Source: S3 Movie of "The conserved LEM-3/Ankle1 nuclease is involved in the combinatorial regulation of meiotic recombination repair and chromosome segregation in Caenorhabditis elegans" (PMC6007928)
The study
The authors combine mutations in DNA repair nucleases and their partners, including the nuclease LEM-3 and the nuclease scaffold protein SLX-4, and examine recombination markers, chromosomes and the meiotic divisions.

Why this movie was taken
It is one of a set of four recordings (wild type, lem-3, slx-4, and lem-3; slx-4) used to compare meiotic chromosome segregation. This one is the slx-4 single mutant. An embryo is filmed in utero, inside a worm paralysed with levamisole, through the first and second meiotic divisions. The only marker is the histone fusion mCherry::H2B, shown in grey, which labels chromatin; other labelled chromatin in the mother may also be in view. Single panel, spinning-disk confocal, one image every 10 s; 201 frames, so about 33 min if every frame is one time point. No clock or scale bar is visible in the first and last frames, and no scale is given.

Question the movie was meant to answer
How do the chromosomes behave and separate during meiosis I and meiosis II in an slx-4 mutant embryo?

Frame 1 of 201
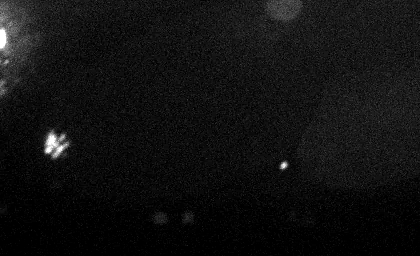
This is a newly fertilized embryo inside its mother, with mCherry::H2B marking chromatin, so the spindle and cell cortex are invisible. The oocyte chromatin is the cluster near one end. In wild type the sperm DNA lies at the end opposite the meiotic spindle (PMC11288632). A small compact spot is seen there, but it sits at the very edge, where this embryo meets its neighbour, so it could be a sperm outside the egg and not the DNA that fertilized it. The intense signal beyond the oocyte chromatin is probably stored sperm in the spermatheca, and the faint round bodies are probably maternal nuclei.

Normally, six bivalents, each a homolog pair joined by a crossover, align on a spindle without centrosomes. Homologs separate in meiosis I and sister chromatids in meiosis II, with one set discarded in a polar body each time. Separation requires recombination intermediates to be resolved. SLX-4 is a scaffold for nucleases that cut these joint molecules, so the movie tests whether its loss leaves chromosomes linked, seen as lagging chromatin or bridges, or whether other pathways compensate.

Now the oocyte appears to be in late prometaphase or metaphase I. Several condensed rods lie roughly parallel, as bivalents do when they orient along the spindle axis. They form one group, with no separated sets or anaphase bridge visible. Some rods overlap, so I cannot confirm six.

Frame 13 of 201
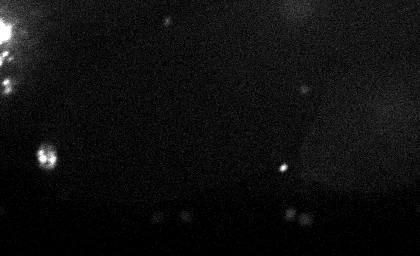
The oocyte is probably moving from metaphase I into anaphase I, the step at which cohesin between homologs is cut. For about the first minute the bivalents keep their parallel alignment. Over the next minute the array compacts and loses its rods, then resolves into two bright masses side by side with a narrow gap. The chromatin also moves toward the nearby end of the embryo, while the compact spot at the opposite edge barely shifts, so this is not simply drift of the whole embryo.

In wild-type oocytes, the meiosis I spindle shortens and rotates until one pole faces the cortex, just as homologs begin to part. The sequence here fits that, though the spindle is unlabelled. A rotating array seen partly end-on could also produce the clustered dots and apparent gap, and a brief focus change dims the chromatin. Widening of the gap would confirm homolog separation. The masses are still too close to judge whether slx-4 loss leaves chromatin bridges.

A faint compact spot has come into view inside the opposite end of the embryo, where the fertilizing sperm's DNA would be expected.

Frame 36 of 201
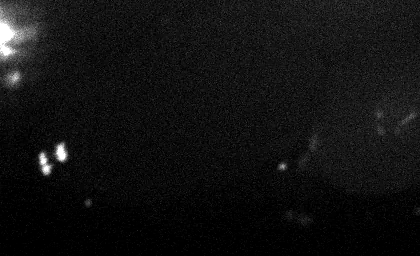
The homologs are now separating in anaphase I, but not quite cleanly. The two masses seen earlier become parallel plates, and the distance between them roughly doubles over almost four minutes, so the gap was real separation and not an array seen end-on. The steady movement fits wild-type oocyte anaphase, in which microtubules between the chromosomes push the sets apart (PMC5684144). The outer set, nearer the end of the embryo, is probably bound for the first polar body.

As the gap opens, a strand of chromatin at one edge still joins the two plates, and it stays continuous for about a minute while the rest of the gap darkens. It then parts on the side of the inner set, leaving a foot on the outer set that shortens over roughly the next 40 seconds, and the outer set finally appears as two lobes. This could be a late-resolving link between homologs. In earlier work, loss of SLX-4 (HIM-18) gave bridges or lagging chromosomes at this transition in 9 of 15 oocytes, against none of 17 in wild type (PMC2770170). A lagging or tilted chromosome without any DNA link could look similar. No chromatin now visibly spans the gap, although H2B could miss a very thin DNA thread.

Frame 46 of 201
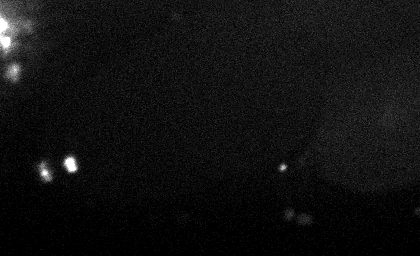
The homologs have probably reached late anaphase I and are nearing the end of separation. Over about 100 seconds the distance between the two sets grows by roughly a third, mostly in the first half, and then nearly levels off. Such slowing is expected as an anaphase spindle reaches its full length. The inner set, which should stay in the egg for meiosis II, rounds up into a compact mass, while the outer set stays elongated and lumpy near the cortex, where it would enter the first polar body. Extrusion itself cannot be confirmed without a membrane marker.

No chromatin is seen across the widening gap, and no piece is left behind. The earlier strand therefore has not become a persistent bridge. If it was a DNA link, it was cut by other pathways, broken by the pull, or thinned beyond detection. The mid-interval dimming is a focus shift, since the compact spot at the far edge fades too, so the outer set's weaker signal need not mean chromatin loss.

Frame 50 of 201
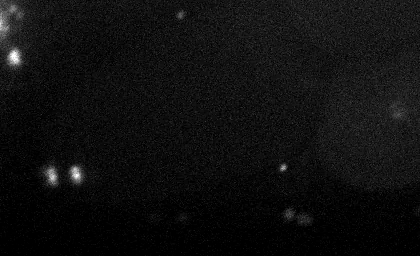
The homolog sets have stopped moving apart, so anaphase I segregation is probably finished and the embryo is at the stage when the first polar body would form. Over about 40 seconds, the distance between the sets falls by only about a tenth, supporting the earlier idea that the spindle has reached its full length. Both sets shift slightly inward together while the compact spot at the opposite edge stays put. Nuclei near the spermatheca also move, so tissue pressing on this end of the embryo is a likelier cause than a spindle force.

The inner set now shows two lobes instead of one compact mass. These could be chromosomes loosening before they reorganise for meiosis II, or the same mass seen at another tilt or depth. The outer set fades and then returns, most likely by leaving and re-entering focus, so it has not lost chromatin. No bridge or lagging piece is visible between the sets, even without SLX-4, although a thin DNA link could still escape detection.

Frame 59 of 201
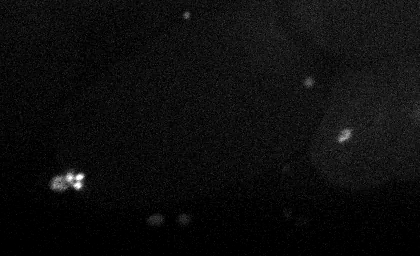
The egg is probably passing from meiosis I into meiosis II. The inner set opens from one mass into several distinct bright bodies, as expected when retained chromosomes separate from one another in prometaphase II. The outer set changes from two bright lobes to a patchy ring and then a dim, rounded mass. This could be polar-body chromatin loosening, but defocus may add to it.

The gap between the sets mostly closes within about 20 seconds, and they now appear to touch. The spermatheca leaves view and other nuclei come in and out of focus, so the embryo has probably shifted or tilted, superimposing sets at different depths. Real re-approach, from spindle collapse, failed polar body extrusion or an unseen thin link, remains possible; in double mutants lacking two resolvase activities, the first polar body stays close to the meiosis II chromosomes (PMC3715425). The contact alone is not evidence of a bridge, since the sets had a clear gap until then.

The compact spot at the embryo's edge fades while the one inside the opposite end becomes clear. The inner spot is the better candidate for the sperm DNA. The elongated chromatin that has appeared probably belongs to a neighbouring embryo.

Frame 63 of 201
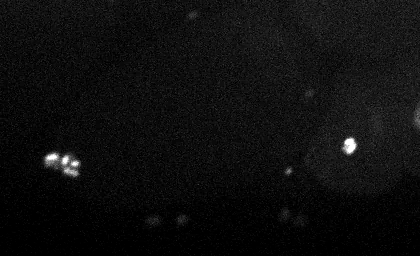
The egg is probably still in prometaphase II, with its retained chromosomes gathered beside the first-division set but not yet aligned in one plate. Over 40 seconds, the inner set shows different combinations of bright bodies and ends as two short bodies and a longer, dimmer one. These could be individual chromosomes or small groups turning as a spindle assembles, but changing focus also selects which ones are seen, so I cannot count the expected six.

The outer set nearly vanishes and then returns with a bright lobe. Chromatin in the neighbouring embryo dims and brightens too, so focus explains much of this. The return corrects my suggestion of polar-body loosening: at least part of that chromatin remains condensed.

Both sets shift together while the nearby maternal nuclei barely move, which fits movement of the embryo or its cortex better than chromosome segregation. Faint signal still lies between the sets, but overlap could explain it, so it does not show an slx-4 bridge.

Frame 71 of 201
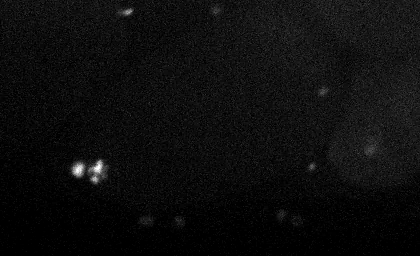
The retained chromosomes are probably congressing toward a metaphase II arrangement. Over the first 50 seconds or so, their separate bodies gather into a ring with a dim centre, the kind of rosette that *C. elegans* chromosomes form when a meiotic plate is seen end-on. Within the next 20 seconds, the ring becomes a narrower, slanted, lumpy group. This could be the plate turning toward a side view as the spindle rotates, but a tilt of the embryo would look similar. Sister chromatids have not visibly separated.

The first-division set becomes one compact mass, probably polar-body chromatin, and a narrow dark gap reopens beside it. This favours overlap over spindle collapse for the earlier contact and shows no slx-4 bridge. Both sets, the probable sperm DNA and the neighbouring embryo's chromatin shift together past nearly stationary maternal nuclei, so the embryos themselves are moving. The neighbour's chromatin blurs and dims, most simply because it leaves focus.

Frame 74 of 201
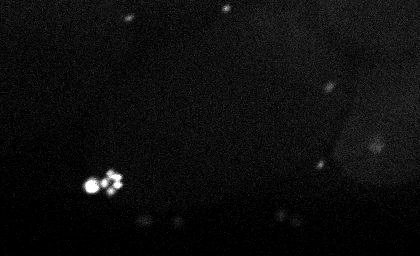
The retained chromosomes are in a prometaphase II or early metaphase II rosette, each still a separate condensed body, with no sign that sister chromatids have begun to part. Within 10 seconds the slanted group reads as a ring again, and it keeps that form for the next 20 seconds. So quick a return makes a change of focus or embryo tilt likelier than the spindle rotation I suggested earlier.

About five bodies surround the dark centre, and one elongated body on the side away from the polar-body chromatin may be two overlapping chromosomes. This is compatible with the expected six, but does not confirm it. Their distinct outlines argue against widespread tangling without SLX-4.

The presumed first polar-body chromatin remains round and compact. The nearest chromosome now almost touches it, but as a discrete body rather than a stretched thread, so this is probably close packing or overlap, not a bridge. Both sets shift together past nearly stationary maternal nuclei, consistent with continued embryo movement.

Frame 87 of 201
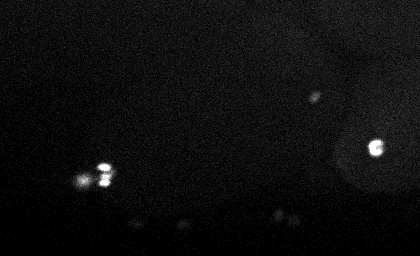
The retained chromosomes now probably form a metaphase II plate, with sister chromatids not yet visibly parted. The rosette first dims and loses members over about 40 seconds; within another 30 seconds the chromosomes reappear as a short row, lying across the line toward the first polar-body chromatin. This row persists for about a minute, unlike the brief slanted view earlier, so lasting reorientation of the plate is plausible. In wild type, the meiosis II spindle also rotates to place one pole at the cortex, but embryo tilt could contribute.

Three main bodies are visible, each somewhat elongated across the row, and one end body stands slightly apart at the close. Other chromosomes probably lie above or below this focal plane, so this is not chromosome loss or clear misalignment. No stretched thread joins the plate to the polar-body chromatin, whose dimming and partial recovery fit defocus.

The neighbouring embryo's chromatin comes back into focus as a bright, compact, notched body. It could be polar-body or mitotic chromatin; nothing here decides between them.

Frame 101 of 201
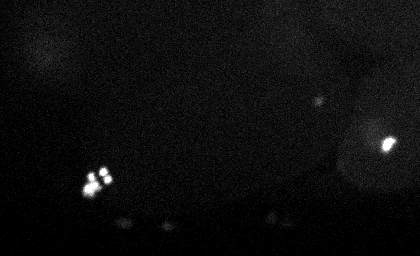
The egg is probably entering anaphase II, when cohesin holding sister chromatids is cut, although a re-tilted rosette remains possible. In the first 50 seconds, two elongated chromosomes lie side by side, then blur as focus is lost. When focus returns about 20 seconds later, four compact bodies form two pairs, one nearer the first polar-body chromatin and one farther away. This is what two chromosomes, each split into its sisters, would look like. The space between the pairs then widens modestly over about 50 seconds, while spacing within each pair changes little. Continued widening would confirm segregation; a ring would argue for a rosette.

The near pair now partly merges with the polar-body chromatin, probably by overlap. Faint signal between the pairs fades as they part, and no distinct thread crosses the gap now, so slx-4 loss shows no lasting bridge here, but other chromosomes may be out of focus.

The neighbouring embryo's compact chromatin now looks like a short bar, and a larger, fainter round nucleus is emerging beside it. Condensed chromatin lying next to an interphase-like nucleus fits a polar body better than a mitotic plate.

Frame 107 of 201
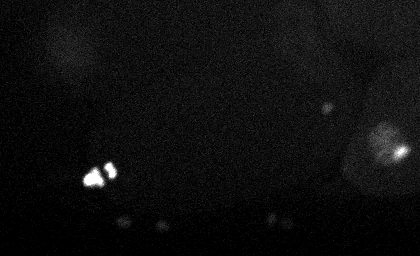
The egg is probably continuing anaphase II, because the sister sets keep their separated, parallel arrangement and do not reopen into a rosette. Over the minute, the two far bodies gradually join into one short, two-lobed plate, while the near pair merges with the first polar-body chromatin into a roughly triangular mass. Sister chromatids commonly close up into plates as anaphase advances, although a small tilt or focus change could also merge their outlines. The dark gap between the sets persists but hardly widens, so further spindle elongation is not yet clear. Nothing bridges it in this plane, giving no sign that loss of SLX-4 leaves sisters linked.

In the neighbouring embryo, the large, diffuse round nucleus becomes clearer beside the dimming bar, which strengthens the reading of a decondensed nucleus or pronucleus next to compact polar-body chromatin. The presumed sperm chromatin, inside the opposite end of this embryo, stays compact and far from the meiotic sets.

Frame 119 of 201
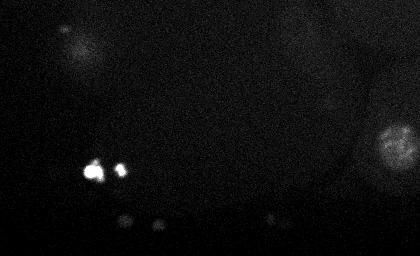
The egg is now clearly in anaphase II: the sister sets move steadily apart over two minutes, and the dark gap between them roughly doubles. This supports sister separation over a re-tilted rosette. As in anaphase I, the likely driver is microtubules elongating between the sets, though the spindle is unlabelled.

The inner set, which should become the egg's maternal pronucleus, shortens into a compact two-lobed body, probably because its chromosomes cluster, though a small tilt could contribute. The outer sisters resolve as an uneven plate against the rounder, brighter first polar-body chromatin. No lagging piece or bridge is visible in the gap, so without SLX-4 the sisters still separate cleanly at this resolution.

The presumed sperm chromatin broadens to nearly twice its earlier width as it fades, while the meiotic chromatin stays sharp. This fits the start of decondensation, though a change of depth could add to it. In the neighbouring embryo, the round body becomes a mottled nucleus as its compact companion shifts out of view, strengthening the nucleus or pronucleus reading.

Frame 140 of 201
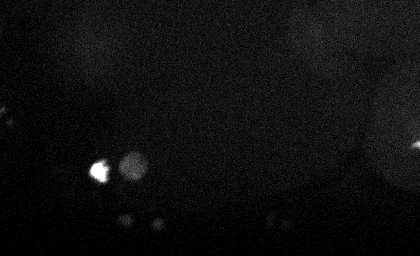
The egg has finished meiosis II, and its retained chromosomes are becoming the maternal pronucleus. The inner set stays compact for about 40 seconds, then loosens into separate streaks. Over the next two minutes it swells into a round, mottled and finally nearly even nucleus, roughly twice as wide as the original cluster. The same histone spread through a larger volume explains the dimming. Defocus is unlikely, because the adjacent polar-body chromatin stays bright and condensed. A nuclear envelope has probably formed and is importing protein, though it is unlabelled.

The outer sisters merge with the first polar-body chromatin into one compact mass, probably by overlap. The pronucleus has a smooth outline with no tail toward it, so without SLX-4 no visible link persists after segregation.

In the neighbouring embryo, chromatin in the mottled nucleus condenses into threads, then a short bright bar at the edge of view as the nuclear outline disappears, consistent with entry into mitosis. No paternal pronucleus is identifiable here.

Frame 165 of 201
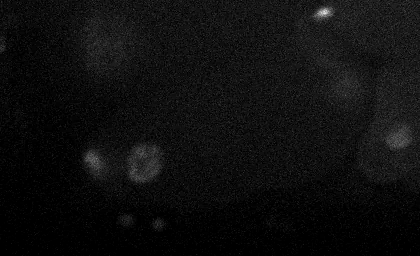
The maternal pronucleus keeps growing and begins to reorganise its chromatin. It widens by roughly a third over about two minutes, then nearly levels off, consistent with continued import through a nuclear envelope. From about halfway through, its even histone signal becomes a mottled rim around darker patches. The patches could be nucleoli or spaces between chromosomes starting to condense for the first mitosis, but no discrete chromosomes are resolved. It stays near the polar-body chromatin, so migration toward the sperm-derived pronucleus is not yet evident.

The polar-body chromatin dims sharply within about 40 seconds, then partly sharpens, which fits defocus better than loss. No tail joins it to the pronucleus, so there is still no visible link without SLX-4.

A diffuse round body near the opposite end may be the paternal pronucleus out of focus, though another nucleus is possible. In the neighbouring embryo, the bar gives way to a compact mass that swells and dims, probably one daughter nucleus re-forming after mitosis; its anaphase was not clearly captured.

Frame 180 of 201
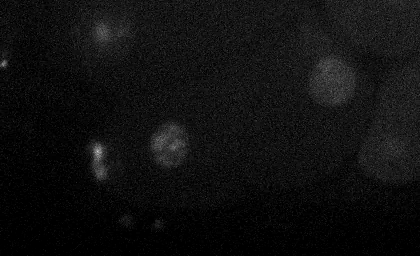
The maternal pronucleus has begun pronuclear migration, the step that brings the two parental genomes together for the first mitosis. It leaves the polar-body chromatin slowly at first and faster over the last minute or so, ending about three-quarters of a nuclear diameter from its start. The polar-body chromatin and nearby maternal nuclei barely shift, so embryo drift is not the cause. In *C. elegans*, dynein pulls this pronucleus along microtubules from the sperm-derived centrosomes, all unlabelled here.

The diffuse body near the opposite end sharpens into a large, even nucleus in the region where the presumed sperm chromatin faded, and moves slightly inward late on, as the paternal pronucleus should. Both strengthen that identification. The maternal chromatin becomes coarser, with brighter patches, probably early condensation before mitosis.

The polar-body chromatin finally resolves into two adjoining bodies, probably the first and second polar bodies, supporting the earlier overlap reading. The departing pronucleus trails no visible thread, further evidence that without SLX-4 no detectable chromatin link persists.

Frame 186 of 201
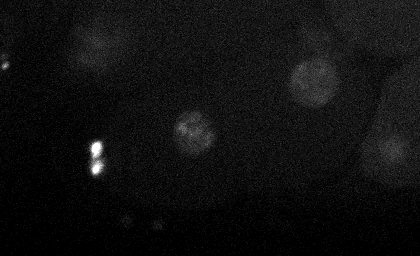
The two pronuclei are now converging, the step that brings both parental genomes together before the first mitosis. Over one minute the distance between them falls by about a quarter. The maternal pronucleus covers more of it, moving throughout and perhaps fastest in the last 10 seconds. The paternal one hardly moves at first, then advances steadily inward. The polar bodies stay in place, so the nuclei are moving within the embryo. In *C. elegans*, dynein on the maternal nuclear envelope draws it toward the sperm-derived centrosomes, while pulling on their microtubules probably moves the paternal pronucleus; none of this is labelled.

Maternal chromatin blurs midway and looks patchy again, with no clear advance in condensation. The paternal chromatin remains more even.

The polar-body chromatin sharpens into two compact, bright bodies as it comes into focus, strengthening the two-polar-body reading. No thread trails from the maternal pronucleus, so there is still no visible link without SLX-4.

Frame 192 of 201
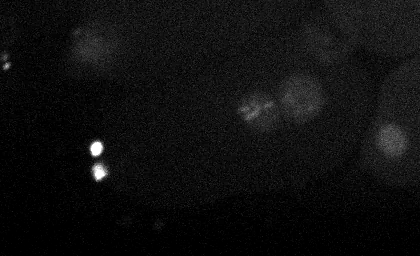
The two pronuclei have met, which places both parental genomes where they can share the first mitotic spindle. The gap between their centres shrinks by almost two-thirds, mostly in the first 40 to 50 seconds, then nearly stops closing as the nuclei come to lie side by side. The maternal pronucleus makes most of the journey, with its fastest steps midway. They meet in the paternal half of the embryo, as expected in wild type, where the pair then normally moves to the centre.

Maternal chromatin changes from patches to distinct short threads by the end, strengthening the reading of condensation in mitotic prophase. Paternal chromatin stays diffuse, but it may be less well focused, so a real lag in condensation is uncertain.

The two polar bodies separate slightly, with no chromatin stretched between them. No thread trails from the maternal pronucleus either, so meiosis without SLX-4 has not visibly hindered its migration or entry into prophase.

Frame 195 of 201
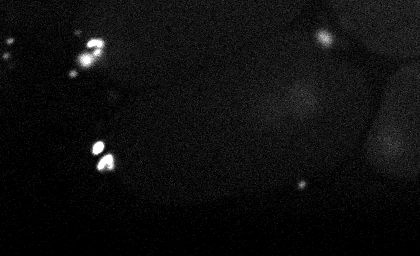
The two pronuclei remain pressed together and have not yet visibly entered mitosis. Over the first 20 seconds their centres draw slightly closer, mostly because the maternal pronucleus nudges toward its partner, but the pair makes no clear move toward the middle of the embryo. The maternal threads shift from a central cluster to an arc along the nuclear edge. This fits prophase chromosomes lying against the nuclear envelope, although it could be a different slice through the same threads. The paternal chromatin still looks more even.

In the last 10 seconds both pronuclei almost vanish. Nuclei in the neighbouring tissue fade too while other bright chromatin sharpens, so this is loss of focus rather than nuclear envelope breakdown. The newly sharp bodies beyond the embryo may be stored sperm or another embryo's condensed chromatin.

One polar body now resolves as two condensed arms joined at one end, probably incompletely clustered chromosomes. A dark gap separates it from the other polar body, so slx-4 loss leaves no visible link between them.

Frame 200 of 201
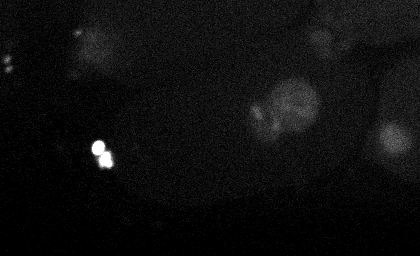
The joined pronuclei are still intact, so the zygote remains in prophase of its first mitosis. Both return to view within 10 seconds, then fade and return together with focus, confirming that their earlier disappearance was not nuclear envelope breakdown. Maternal chromatin is in condensed threads, ending as two short bodies near opposite edges around a dim interior; a changing focal slice probably explains much of that rearrangement. The paternal nucleus shows faint mottling and short streaks, perhaps early condensation, so any lag may be small.

The pair shifts about a fifth of a nuclear diameter toward the embryo's middle, mostly in the last 10 seconds, while the polar bodies stay put. This may be the start of centration, normally driven by dynein pulling on centrosomal microtubules, but a focus change could contribute.

The polar bodies now touch, probably by overlap, since a dark gap separated them before. Overall, this slx-4 embryo completes both meiotic divisions without a persistent visible bridge.

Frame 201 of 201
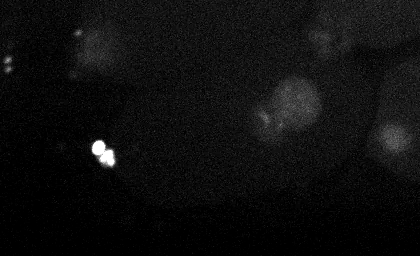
The zygote is still in first-mitosis prophase when the movie ends, with both pronuclei intact and pressed together. In these last 10 seconds the pair moves slightly back toward the paternal end instead of continuing inward, which weakens my suggestion that centration had begun. The maternal chromatin keeps its condensed threads, now seen as a slanted streak and a fainter one near the contact with the paternal nucleus. The paternal chromatin looks nearly even, so its early condensation remains uncertain.

One polar body stays round while its lobed neighbour changes outline, probably by turning slightly or crossing focus. They still touch, with no stretched chromatin between them.

In this embryo, then, homologs and sisters separate without a persistent visible bridge, although a chromatin strand joined the homolog sets for about a minute in early anaphase I. If that strand was a DNA link, other activities, possibly including LEM-3, a midbody nuclease that cuts chromatin bridges in dividing embryos (PMC5820297), may have resolved it without SLX-4, or tension may have broken it. The double mutant tests that idea, and H2B could still miss fine DNA threads or chromosomes outside this plane.

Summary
In *C. elegans*, the oocyte completes both meiotic divisions after fertilization, discarding one chromosome set each time. Resolved recombination intermediates let homologs, then sisters, part. With 10 s per frame, bivalents were aligned at the start, compacted by about 2 min, and homologs separated in anaphase I until about 7.5 min, with a chromatin strand joining the two sets for about a minute near 4 min. The retained chromosomes opened into individual bodies by about 9.5 min, formed a rosette by about 12 min and probably a metaphase II plate by about 14 min. Sisters began to part at about 16.5 min and were clearly apart by 20 min, probably driven by unlabelled microtubules. The inner set swelled into a maternal pronucleus by about 23 min, while polar-body chromatin stayed condensed. The probable sperm DNA lay inside the opposite end and broadened from about 18 min; the paternal pronucleus later appeared near the same place. The maternal pronucleus grew, began condensing its chromatin, migrated from about 28–30 min and met the paternal pronucleus near 32 min. The joined pronuclei were still intact, in probable first-mitosis prophase, at 33 min.

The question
In this slx-4 embryo, homologs and then sisters separate into distinct sets, without a persistent visible chromatin bridge. Meiosis I (frames 13–46) is not quite clean: a strand at one edge spans the opening gap for about a minute (frames 22–28), parts next to the inner set and shrinks onto the outer set by about frame 34. In the companion wild-type recording, the gap at similar separation is nearly dark, and in the lem-3; slx-4 recording chromatin between the sets lasts longer and a strand is still seen between the first polar body and the retained chromosomes in meiosis II. Earlier work found bridges or lagging chromosomes in 9 of 15 slx-4 (him-18) oocytes at this transition (PMC2770170). Frames 101–119 show the sister sets moving apart, and frames 140–180 show a smooth pronucleus leaving the polar bodies without a trailing thread. The movie answers the question partly: six chromosomes were never counted, focus varied, H2B may miss fine DNA threads, and one embryo per genotype gives no defect frequency. The comparison suggests, but does not prove, that LEM-3 helps remove links left without SLX-4.

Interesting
1. The chromatin strand in early anaphase I breaks at one end and stays with the outer set (frames 22–34). It may be an unresolved homolog link that is cut or snapped, or a chromosome arm that lags. Confidence is moderate that the strand is real, low on its cause. Full z-stacks of many slx-4 embryos, with and without the breaks that start recombination (spo-11), would test it.

2. Maternal chromatin forms threads while paternal chromatin stays nearly even (frames 192–201). The paternal genome, repackaged from sperm, may condense later, although wild type may do the same. Confidence is low to moderate because focus differs. Full z-stacks with a condensin or phospho-H3 marker, in wild type and slx-4, would test this.

3. Polar-body chromatin stays compact while sister-derived chromatin nearby swells into a pronucleus (frames 140–201). The polar body may lack a competent nuclear envelope or enough import factors. The contrast is clear; the cause is a guess. Nuclear-pore and import reporters with a membrane marker would test it.

